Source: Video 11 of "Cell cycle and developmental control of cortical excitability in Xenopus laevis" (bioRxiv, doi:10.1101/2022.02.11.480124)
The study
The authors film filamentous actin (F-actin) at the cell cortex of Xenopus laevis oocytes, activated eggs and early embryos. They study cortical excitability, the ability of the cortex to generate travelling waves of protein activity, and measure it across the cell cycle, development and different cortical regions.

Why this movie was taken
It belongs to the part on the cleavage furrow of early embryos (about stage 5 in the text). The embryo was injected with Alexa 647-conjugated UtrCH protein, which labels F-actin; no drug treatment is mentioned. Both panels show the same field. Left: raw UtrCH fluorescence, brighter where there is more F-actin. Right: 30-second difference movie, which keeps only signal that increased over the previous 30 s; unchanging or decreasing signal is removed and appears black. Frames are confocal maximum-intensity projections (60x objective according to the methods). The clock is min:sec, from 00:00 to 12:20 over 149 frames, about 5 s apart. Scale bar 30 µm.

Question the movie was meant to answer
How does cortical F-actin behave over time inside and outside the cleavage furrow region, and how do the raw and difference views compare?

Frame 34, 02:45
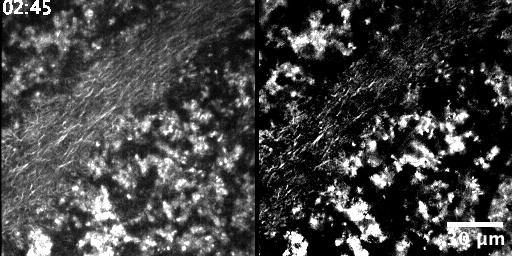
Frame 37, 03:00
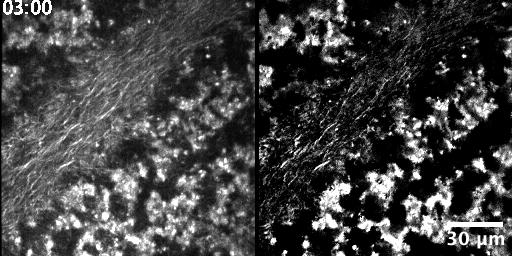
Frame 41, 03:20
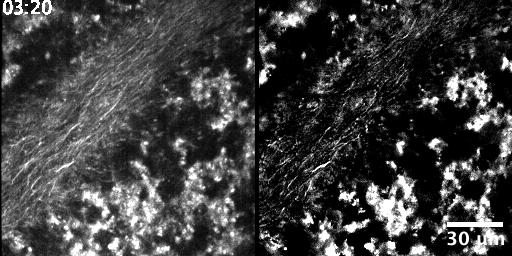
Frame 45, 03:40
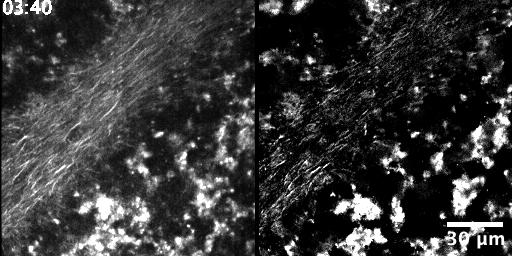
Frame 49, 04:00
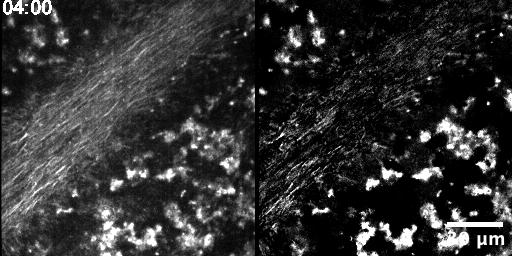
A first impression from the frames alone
The two sides of the furrow band slide past each other along its length. Seen in frames: filaments along the upper margin run toward the upper field edge, while those along the lower margin and its flank run the opposite way. The centre is nearly still. Speeds are about 2-10 µm/min, fastest near frames 56-63, and the sliding starts well before the wedge opens. Opposite motion around a still centre rules out simple drift. The background describes only assembly dynamics. Established: counter-rotating cortical flows parallel to the furrow occur in some C. elegans divisions, and actin-dependent chirality has been described in Xenopus eggs. Inference: the sliding could be an active chiral flow of the cytokinetic cortex, or the two future daughter surfaces being twisted by neighbours or mounting. It also means part of the linear gain in the difference view is movement, not assembly.

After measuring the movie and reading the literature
Frog furrow's two edges slide in opposite directions
In one of three dividing frog embryos measured, actin at the two edges of the forming cleavage furrow slid in opposite directions along the furrow, about 10 µm per minute relative to each other, while the middle moved little; whether this is a built-in handed flow, lopsided pulling or twisting of a flattened embryo is untested.

The tests that would decide the cause could not be run or did not help it: consistent handedness across embryos, loss on myosin or formin inhibition, and comparison without the coverslip. Clear counter-flow is seen in 1 of 3 embryos measured, and the other two tests are partial.

As this frog blastomere divides, aligned actin cables form a band across its surface. The first reader saw the two margins slide in opposite directions, and that is correct. Before the furrow there is no relative motion (0.16 ± 0.36 µm/min). In frames 33-72 the margins slide past each other at 10.2 ± 3.3 µm/min, never below 5.4 in any of ten blocks, while the centre is slow and the lower far cortex is near zero. At matched positions the margins move oppositely at 5 of 5 places in each of three windows between frames 33 and 74. Kymographs show the individual tracks. Movie 12 repeats the profile but is the same embryo. Sliding begins near frame 21, peaks in frames 65-74, and becomes one-way flow after about frame 105.

The motion is shear plus a smaller shortening along the band. It is not a rigid rotation of the whole field, since the lower cortex comes to rest. Some results are less tidy. The upper margin is unsteady, and the upper flank still moves at about 2.5 µm/min at the edge of view, so twisting of the upper daughter remains possible. Late zeros in the lower flank may be partly static background.

In Movie 10, with only one flank visible, there is two-sided shortening and a flank bias of 0.2-3.1 µm/min, if anything the opposite way. In Movie 5 first cleavage shows no clear shear 25-57 µm from the furrow (differences up to 1.3 µm/min), although imposed shear of ±4.7 was recovered; nearer margins are unresolved.

The cause is therefore inference. Unequal or oblique contraction in a gently compressed embryo leads (about 0.45), though uniform sliding along the band does not favour it. Active chiral flow, as in C. elegans AB cells, is about 0.25, and daughter twist about 0.2. Compression is known to induce rotational flow in the C. elegans zygote.

The paper does not report the motion; it calls the cables stable relative to the waves, and its kymographs run across the band. The idea that sliding inflates the difference view was not supported. What is new is one frog example of a known kind of flow. Danilchik 2006 could not be opened.

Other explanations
1. Active chiral counter-flow (about 0.25). For: near-antisymmetric, uniform along the band, begins with ring assembly, relative speed of the order seen in C. elegans AB (v_c -7 µm/min). Against: consistent handedness is the needed test and cannot be run; 0 of 2 other embryos show clear counter-flow and the Movie 10 bias is of opposite sense.
2. Twist of the two daughters by neighbours, mounting or spindle skew (about 0.2). For: compression; upper flank still moves +2.5 at the edge of view. Against: the lower flank falls toward zero by 48-62 µm, and in frames 75-105 at 20-40 µm is near rest while the margin beside it moves at 6-9 µm/min. Caveats: far tracers are actin waves, and zero-shift correlation at lag 25 frames is 0.20 at 20 µm and 0.11 at 40 µm in frames 75-90, so static background or stationary puncta may pull that value toward zero.
3. Artefact, or treadmilling read as motion (about 0.05). Against: pre-furrow zero, opposite signs at the same time, individual tracks lasting minutes. Treadmilling is not formally excluded.
Other causes: about 0.05.

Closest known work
Nearest, PMC7394549 (opened, passages): C. elegans AB-lineage divisions have counter-rotating flows parallel to the furrow with consistent handedness (AB v_c -7.0 µm/min; P0 about 0). Same geometry, similar order of speed. Left as new: one frog furrow with such motion, without handedness, replication or cause.
PMC6803361 (opened, passages): compression induces rotational cortical flow in the C. elegans zygote; rga-3 RNAi appears to give counter-rotating flows on the two sides of the furrow. Same context of flattening; mainly rotation in wild type.
PMC4269833 (opened, passages): active torque drives counter-rotating flow in the C. elegans zygote; cites Danilchik et al. 2006 on Xenopus egg cortex chirality, which I could not open.
PMC9639825 (opened, passages): formin inhibition and Xenopus laterality; no furrow flow in the passages read.
PMC5117871 (search result only): flow aligns furrow actin.
Eight searches gave no Xenopus furrow counter-flow in the titles and openings shown.

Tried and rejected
Drift: lower far cortex and pre-furrow frames stay near 0. Fixed pattern: zero-shift correlation at lag 25 is at most 0.06 in frames 55-74, but 0.20 and 0.11 at 20 and 40 µm in frames 75-90, so late flank zeros are less secure. Pure shortening along the band: present but smaller than the shear.
My own argument that each margin shortens toward a different place: rejected as independent evidence, because sliding is nearly uniform at matched positions.
My earlier statement that the flow is confined to the margins: narrowed, because the upper flank still moves at the edge of view.
Movement inflating the difference view: following the motion over 30 s raised correlation modestly (0.15 to 0.30 at 16 µm below centre) but did not lower the positive difference there (6.3 to 7.9) and changed other strips little, so this test does not support the claim. It uses one shift per strip and would miss uneven motion.
First window placement missed the upper margin, corrected in a check. Code errors in checks were rerun in checks.

